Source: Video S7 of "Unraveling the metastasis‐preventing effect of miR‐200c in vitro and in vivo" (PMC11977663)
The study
The authors alter miR-200c expression in human breast cancer cell lines and study metastasis in mice and cell migration in culture, from groups of cells down to single confined cells.

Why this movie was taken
It belongs to the single-cell confinement assay. One MCF7 cell (epithelial, Luminal A) with miR-200c knocked out by TALENs sits on a fibronectin-coated dumbbell: two square islands joined by a thin bridge, on a passivated surface. Single panel, brightfield with overlay. Blue is the nuclear stain Hoechst 33342. The pink dumbbell is probably the Alexa647-labelled fibronectin; the caption does not explain this colour. The methods give a 10× objective, 37 °C and one image every 10 min; the 153 frames would then span about 25 h if none were skipped. No clock is printed. Scale bar 35 µm.

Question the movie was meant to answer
How do the position and shape of a single miR-200c knockout MCF7 cell on the two-island pattern behave over time?

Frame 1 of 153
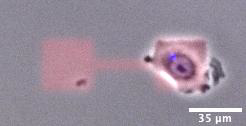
A single MCF7 breast cancer cell lacking miR-200c is confined to two fibronectin islands joined by a narrow bridge. Its integrins can grip fibronectin but find little hold on the passivated surface, so to migrate it must push an actin-driven protrusion along the bridge, anchor it on the empty island, then pull nucleus and rear through by actomyosin contraction. In other work, miR-200c restrains ZEB1 and ZEB2, which silence E-cadherin, but MCF7 knockout clones kept their E-cadherin without detectable ZEB activation; they raised the actin crosslinkers filamin A and B and migrated more (PMC5931999). With no neighbours to adhere to, this assay asks whether the cell's own machinery can polarize and cross.

At the start the cell is attached and well spread on one island, with the other empty. It fills the island's outer corners but leaves one corner beside the bridge bare, spanned by a straight, bright edge. Such an edge suggests contractile actin cables under tension between adhesions, though actin is not labelled. The cell tapers onto the bridge mouth and ends there in a small dark knob several micrometres beyond the island, probably an early probe. The oval nucleus, with a dark nucleolus, sits within the island. Hoechst fills it faintly and is far brighter in a compact spot at its edge nearest the bridge, which could be condensed chromatin, a micronucleus or a dye-loaded body.

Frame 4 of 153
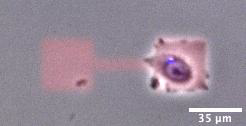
The cell is exploring its whole boundary and has expanded into most of the bare corner beside the bridge, but it has not committed to crossing. The taut free edge lasts into the next frame, while a dark protrusion forms low on the island beside it; the edge then breaks up as the cell spreads into the corner. Probably Arp2/3-driven actin polymerization pushes membrane onto this fibronectin, and new integrin adhesions relieve the need for a bridging contractile edge.

Small dark, short-lived protrusions, probably thick membrane ruffles, change shape or site from frame to frame. A blurred, nearly detached mass beyond the outer edge is gone within one frame; it may have been a passing particle, or membrane that found no anchorage on the passivated surface. The probe at the bridge mouth elongates to about 10 µm, widens into a wedge, then thins and fades. The nucleus moves about 4 µm, some 3 µm of it toward the bridge and the rest sideways toward the newly filled corner, so the cell body is recentring as the cell spreads. With the probe fading, this is not yet sustained front–rear polarity.

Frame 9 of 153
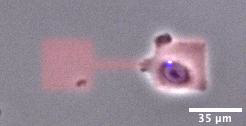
The cell has gained a firmer foothold on the bridge, but the nucleus and most of the cell body remain on the original island. The thin probe, which seemed to be fading, thickens abruptly into a dark lobe, then becomes a broader, paler foot that persists with a ragged tip. This sequence fits a thick ruffle flattening onto fibronectin, where integrin adhesions probably stabilize it. It covers roughly the first quarter of the bridge.

Protrusive activity elsewhere still competes with it: dark lobes appear at one outer corner, then another, and finally a large one bulges beyond the bridge-side corner opposite the newly filled one. The earlier lobes vanish by the next frame, so local actin bursts are probably not yet concentrated at one front. Some could be pressure-driven blebs, which sparse sampling cannot exclude. The nucleus moves only a couple of micrometres, too little to show that traction is pulling it toward the bridge.

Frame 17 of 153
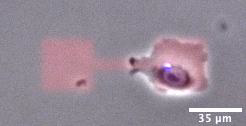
The cell has lengthened its foothold on the bridge from about a quarter to roughly two-fifths of the span, but its nucleus has barely followed. The advance is a burst: after holding still, the foot gains about 9 µm within a single frame and flares into two dark lobes, probably an actin-driven front spreading past the narrow fibronectin track. It then stalls and draws back slightly, narrowing onto the bridge behind a smooth, concave edge, before lobes reappear at the tip. Adhesions probably hold this foot against contractile tension, although neither is labelled.

Ruffles still come and go around the island, and a dark, jointed extension juts briefly past the outer corner behind the nucleus, so polarity remains incomplete. The outer margin becomes scalloped, perhaps through small retractions between adhesions, but the cell keeps its grip there. The nucleus shifts mainly sideways, by 2–3 µm, and only about 1–1.5 µm toward the bridge, so traction from the foot is not yet moving the body much. Drifting particles now make it uncertain whether every earlier dark lobe belonged to the cell.

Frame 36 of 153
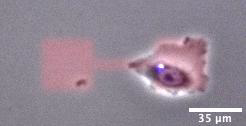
The cell stays in a tug-of-war between its bridge foot and the outer corners of its island, with the first hint that the cell body is yielding toward the bridge. The foot makes no net advance: its tip moves back and forth by a few micrometres at about two-fifths of the span, while its flared front narrows to a single point on the fibronectin. Its flanks straighten into a wedge running into the cell body, as expected for membrane under tension between adhesions.

Protrusion also switches to the opposite side. Dark ruffles build at one outer corner, then a larger one forms at the other and flattens into a thin sheet, probably by adhering to fibronectin. Such competing fronts could share actin and membrane tension, which would help explain the stalled foot. The nucleus nevertheless creeps roughly 2–4 µm toward the bridge across several frames, perhaps pulled by the foot's traction. The shift is too small to call a commitment, because both outer corners remain held.

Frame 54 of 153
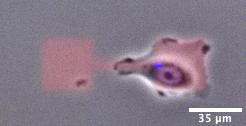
The cell has broken the stall on the bridge, but its nucleus has not followed. The foot first flares and narrows with little net advance, then gains roughly 8 µm within the last three frames, reaching about two-thirds of the span. It becomes an elongated lobe with dark, thick margins overhanging the bridge and a narrower neck behind. This fits a new actin-driven ruffling front that gains hold on the fibronectin beneath while its flanks extend over the passivated surface, though pressure-driven extension cannot be excluded.

The body still grips its island. Early on, the cell re-spreads along the island's side edge, leaving shallow concave arcs between its attached corners. At the end the outer margin bows slightly inward between corners and a dark lobe forms at one of them, so tension may be rising without rear release. The nucleus stays essentially in place, so the slight creep noted earlier did not develop into translocation; traction from the foot is probably still balanced by rear adhesions.

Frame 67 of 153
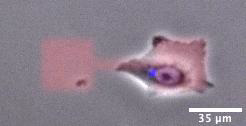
The cell stalls again at roughly two-thirds of the bridge, its nucleus still on the starting island. The bulbous front collapses within two frames into a narrow spike on the fibronectin, and its tip then wavers by only about a micrometre. The overhanging flanks probably found no adhesion, while adhesions at the tip held. The foot's flank straightens from a curved neck into a broad wedge, suggesting sustained tension between the tip and the body.

Ruffling alternates elsewhere: the bridge-side corner ruffles, quiets, then ruffles again, while in between an outer corner sends a pointed protrusion past the fibronectin. The rear remains attached, so polarity is still unresolved.

The nucleus shifts only about 2 µm, yet the bright Hoechst spot moves about 5 µm relative to it, around to its bridge-facing end and largely outside its brightfield outline, while the fainter Hoechst of the main nucleus stays within that outline. The spot is therefore probably a separate body, such as a micronucleus or dye-loaded vesicle. Much earlier it lay beside a light-refracting granule, which leans slightly toward a vesicle or ingested debris; nuclear rotation is still possible.

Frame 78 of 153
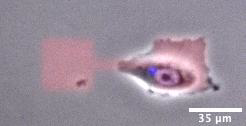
The cell remains stalled on the bridge, but its thick central body is being reorganized along the bridge axis. The foot's tip stays within about a micrometre or two while changing from a spike to a blunter, wider end, so adhesion there probably holds without net advance. Around the nucleus, the dark cytoplasm extends rearward and forms a spindle bordered by a brighter halo, as expected if the body is thickening beside the flat sheet that still covers the rest of the island. Tension between foot and rear could produce this, although neither force nor adhesion is labelled.

Ruffling continues at two sites rather than moving from one to the other. At the bridge-side corner a dark lobe breaks down, re-forms, and finally returns as a ruffle along most of the side edge before it too is lost. The outer corner behind the nucleus meanwhile keeps sending short protrusions past the fibronectin and ends with a dark knob. The side edge between the two still-held corners bows inward, then refills with a ragged margin just as the long ruffle runs along it, indicating renewed spreading rather than rear release. The nucleus barely moves. The Hoechst spot stays mostly outside its bridge-facing end, still distinct from the faintly stained main nucleus.

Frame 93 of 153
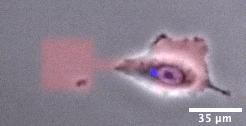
The cell remains locked between its bridge foot and the rear, and protrusion away from the bridge now dominates. At the outer corner behind the nucleus, a dark lobe thins into a spike that persists at much the same length, then roughly doubles within the last two frames to about 15 µm, ending in a small bulb. Because its tip moves outward while the corner stays put, this is probably an actin-filled, filopodium-like extension rather than a retraction fibre; a membrane tether is possible. Its persistence shows that extensions over passivation need not collapse at once.

The foot tapers from a blunt end to a point and gains only 2–3 µm, so its hold lasts at about two-thirds of the span. Ruffles recur at the corners of the flat sheet, including the bridge-side corner. The nucleus drifts about 2 µm away from the bridge, with the Hoechst spot keeping its place at the bridge-facing end, so traction is still not translocating the body.

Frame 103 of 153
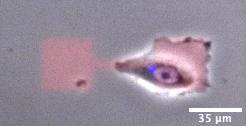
The cell keeps building protrusions over the passivated surface behind the nucleus and losing them, while its foot only holds position. The long spike at the outer corner shortens and is gone within three frames; a dark lobe then forms at the same corner, and a second spike of roughly 14 µm appears within one frame, only to vanish two frames later. The corner is probably a recurrent site of actin assembly, with extensions that retract for lack of adhesion. The earlier spike's persistence was therefore temporary. Coarse sampling still leaves room for retraction fibres or membrane tethers.

The outer margin bows inward and refills repeatedly, once with a ruffle along most of its length, so the rear is renewing its spread rather than releasing.

The foot's tip turns from a point to a dark, blunt end without net advance, probably as its front ruffles again. The nucleus creeps 2–3 µm back toward the bridge, roughly undoing its previous drift, so it is wavering rather than translocating.

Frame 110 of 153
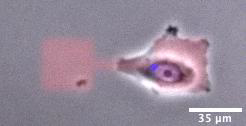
The cell shifts its main off-pattern protrusion to the island's side edge, while neither the foot nor the nucleus makes progress. A dark ruffle at the bridge-side corner grows within one frame into a pointed extension about 8 µm past the fibronectin, collapses by the next into a low ruffle along the edge, then regrows farther from the bridge to a similar length and ends with a dark, knobbly tip. Its broad base suggests branched-actin protrusion rather than another thin spike; the tip may be membrane folding upward for lack of adhesion, though a particle caught there cannot be excluded.

The outer corner behind the nucleus still ruffles, with a lobe that curls around it and runs along the neighbouring edge before fading, but long spikes do not return. The site of extension is therefore not fixed.

The foot broadens to a blunt, briefly two-cornered end but draws back only about a micrometre, so its adhesions probably hold. The thick cytoplasm behind the nucleus changes from pointed to rounded, perhaps through locally eased tension. The nucleus moves about 2 µm, both sideways and away from the bridge, mostly in the last two frames.

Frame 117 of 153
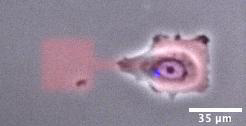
The cell now protrudes briefly around almost its whole island boundary, still without turning that activity into a crossing. The side-edge extension lengthens to about 13 µm, thins, shrinks to a small wedge, briefly puts out a hooked tip and is lost. It thus became the kind of thin spike I had argued against, so its broad base was a poor guide to its form. Ruffles meanwhile visit the opposite edge, then the outer margin. A spike of roughly 9 µm on that opposite edge gives way to a dark lobe at the same site, then only a faint remnant, before dark lobes return along the first side. Actin assembly probably keeps restarting at sites where adhesion fails.

The foot narrows to a point again without net advance. The thick cytoplasm behind the nucleus becomes broader and rounder, undoing much of the earlier spindle, perhaps as axial tension eases. The nucleus withdraws 2–3 µm from the bridge while moving a similar distance sideways at most, so it is recentring on the island rather than being pulled off it. The Hoechst spot moves about 4 µm across its bridge-facing end, in the opposite lateral direction, consistent with a separate body, though rotation remains possible.

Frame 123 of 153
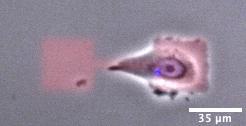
The cell breaks its long stall on the bridge, lengthening its foot by about 7 µm to reach nearly four-fifths of the span, while its nucleus stays on the starting island. Unlike the earlier bursts, this advance is mostly gradual: the blunt front narrows onto the fibronectin and creeps forward, makes its largest step of about 3 µm near the end with a small dark bulb at its tip, then holds as a slender spike. Actin polymerization probably drives the tip while new integrin adhesions secure each gain.

The foot's ragged flank becomes a smooth, concave edge matching the other side, as expected if membrane is tightening between the tip and the bridge-side corners. Ruffles still alternate between the two side edges but remain short, and the lobe at the outer corner fades. Protrusion may be shifting toward the bridge, yet both outer corners stay attached, so rear adhesions probably still hold the body back.

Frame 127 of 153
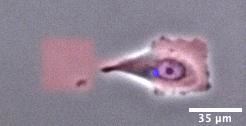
The cell resumes its advance along the bridge, gaining about 5 µm to cover nearly nine-tenths of the span, but it has not yet touched the empty island. The foot moves forward 1–2 µm per frame without drawing back, while its slender tip thickens into a dark, elongated club. This fits an actin-rich ruffling front adding new integrin adhesions as it goes, although neither actin nor adhesions are labelled. Its smooth concave flanks persist, as expected for membrane held taut between the tip and the bridge-side corners.

The foot still lengthens without carrying the body: the nucleus shifts only about 1–2 µm sideways, and the rear stays spread to both outer corners. Ruffles shrink and return on the side edges, and the outer corner that had quietened forms a short protrusion, then a dark lobe. Steady bridge growth therefore does not require protrusion elsewhere to stop, weakening my suggestion that activity was shifting toward the bridge.

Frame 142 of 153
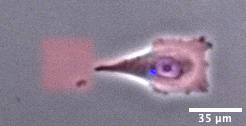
The cell has extended its foot across the whole bridge, bringing the tip to the near edge of the empty island, but the nucleus and rear remain on the starting one. The tip first stalls, apart from one frame in which it lunges about 3–4 µm as a fine point to the island's edge and is pulled back by the next, so that first contact probably formed no adhesion strong enough to hold. Late in the interval it gains 4–5 µm as its thick club thins to a point, and this time it stays. Small bumps on the foot's flanks disappear, leaving smooth concave edges, consistent with renewed polymerization at the tip and taut membrane behind. The foot has not fanned out, so firm adhesion there is not yet shown.

Dark ruffles move from one outer corner to the other, and the outer margin bows slightly inward between them, yet both corners hold. The nucleus moves only about 2 µm bridgeward, so traction still does not overcome rear anchorage. A dark mass beside the bridge-side corner comes and goes; it may be a ruffle or an attached particle.

The Hoechst spot shifts across the nuclear end and briefly farther from the nucleolus, favouring a body separate from the main nucleus. The main nucleus's faint Hoechst signal begins to brighten, by about a third, while the spot does not; dye uptake, a change in nuclear height or focus, or chromatin compaction could each explain this.

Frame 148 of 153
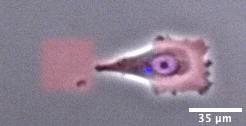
The cell is still anchored at both ends, but its nucleus now edges toward the bridge. After holding still for the first half of the interval, the nucleus creeps bridgeward in each of the last three frames, about 2 µm in all, and its leading end reaches the bridge mouth. Traction from the foot may be starting to pull the body, but the cell has wavered this far before, so it is not yet translocation.

The Hoechst spot moves first, about 3 µm bridgeward, and the nucleus then partly closes the gap. This independent motion further supports a separate body.

The foot's tip stays at the empty island's near edge and changes from a point to a blunt, dark knob, probably a ruffle that has not spread onto the fibronectin.

Dark lobes come and go at the bridge-side corners, though some may be particles. At the end the outer margin becomes scalloped with several dark lobes, suggesting renewed ruffling between small retractions. Both outer corners hold, so the rear has not released.

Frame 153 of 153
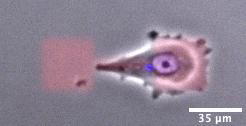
The cell ends the recording stretched across the bridge but still not transferred. Its bridgeward nuclear creep stops, with the nucleus ending within about a micrometre of where it began, so my suggestion that traction was starting to pull the body is not supported. The thick cytoplasm instead expands a few micrometres rearward and rounds up behind the nucleus, probably as local tension or spreading changes. The nucleus's own Hoechst signal keeps brightening, unlike the spot, which further separates the two; the cause is not clear from this movie.

The foot's knob thins to a point again and wavers by 1–2 µm at the empty island's edge without fanning out. The scalloped outer margin refills and holds, while ruffling shifts mainly to the bridge-side corners: one grows a spike, loses it, regrows one of roughly 8 µm, then shows a round lobe; the other flares darkly and quickly shrinks.

Over roughly 25 h, this knockout cell therefore protruded vigorously and spanned the bridge, but never coupled that extension to rear release and nuclear translocation. The wild-type MCF7 cell in the companion movie stayed compact on its island and put no lasting foot on the bridge, which fits more protrusion after miR-200c loss, but one cell of each kind cannot show that the loss caused it.

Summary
The cell moves by pushing actin-driven protrusions over fibronectin, anchoring them through integrins, then pulling its nucleus and rear forward. Here the first steps worked and the last did not. (Actin, adhesions and force are unlabelled; times assume 10 min per frame.) The cell nearly filled its island in the first half hour and had a lasting foot on the bridge by about 1.3 h. A single burst at about 1.8 h took the foot to two-fifths of the bridge, where it stalled. It surged to two-thirds by 8.8 h, held there for over 10 h, then advanced from about 19.5 h. It touched the empty island's near edge for one frame at 21.5 h and reached it to stay by about 23.5 h. Ruffles and spikes kept forming around the island, many beyond the fibronectin, and were lost. The rear corners held throughout. The nucleus shifted about 11 µm bridgeward, of which about 4–5 µm came in the first 1.3 h and nearly 9 µm before 6 h; it then wavered by a few micrometres, stopped at the bridge mouth and never entered the bridge.

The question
The cell's position stayed on the starting island, while its shape changed from compact and well spread (frame 1) to a long wedge reaching the other island with a square rear (frame 153). Elongation came in bursts and creeping advances separated by stalls: two-fifths of the bridge at frame 36, two-thirds at 93, nearly four-fifths at 123, and all of it by 142. The thick body around the nucleus became spindle-like and then rounder, and margins fluctuated throughout. There was no crossing. In the companion movies, a wild-type MCF7 cell stayed compact on its island with no lasting foot on the bridge, while an MDA-MB-231 control cell crossed repeatedly, carrying its nucleus across. This knockout cell falls between them: more protrusive than that wild-type cell, yet unable to transfer. The movie answers clearly for this cell, but one cell of each kind cannot establish an effect of miR-200c loss.

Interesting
First, the foot advanced about 24 µm after frame 36, while the nucleus moved only about 2–3 µm bridgeward. Extension and translocation are uncoupled, probably by rear adhesion or insufficient contractility. Confidence is high in the observation, low in the cause. MCF7 knockout clones raise filamins A and B without detectable ZEB activation or E-cadherin loss (PMC5931999), so a partial, cytoskeletal change is one possible background. Traction microscopy with paxillin and myosin II reporters, or local rear detachment, could test it.

Second, Hoechst stains the main nucleus faintly, and a much brighter compact body left the nuclear outline but stayed at its bridge-facing end, its distance from the nucleolus growing from about 7–10 to 12–14 µm. It may be a micronucleus, dye-loaded lysosomes or ingested debris; a light-refracting granule beside it in the first hours leans toward the latter two. Over the last 3 h the nucleus's own Hoechst brightened by more than half while the body's did not, from dye uptake, nuclear height or focus, or chromatin compaction. I am fairly sure the body is separate from the main nucleus, unsure of its identity. Lamin, LysoTracker and centrosome markers with confocal imaging would distinguish these.

Third, spikes up to about 15 µm extended over the passivated surface and mostly vanished within a few frames, though one lasted over 2 h. They could be filopodia probing for adhesion, or membrane tethers. Confidence is moderate for active extension, since the tips moved outward. LifeAct imaging every few seconds, with formin or Arp2/3 inhibition, would test it.

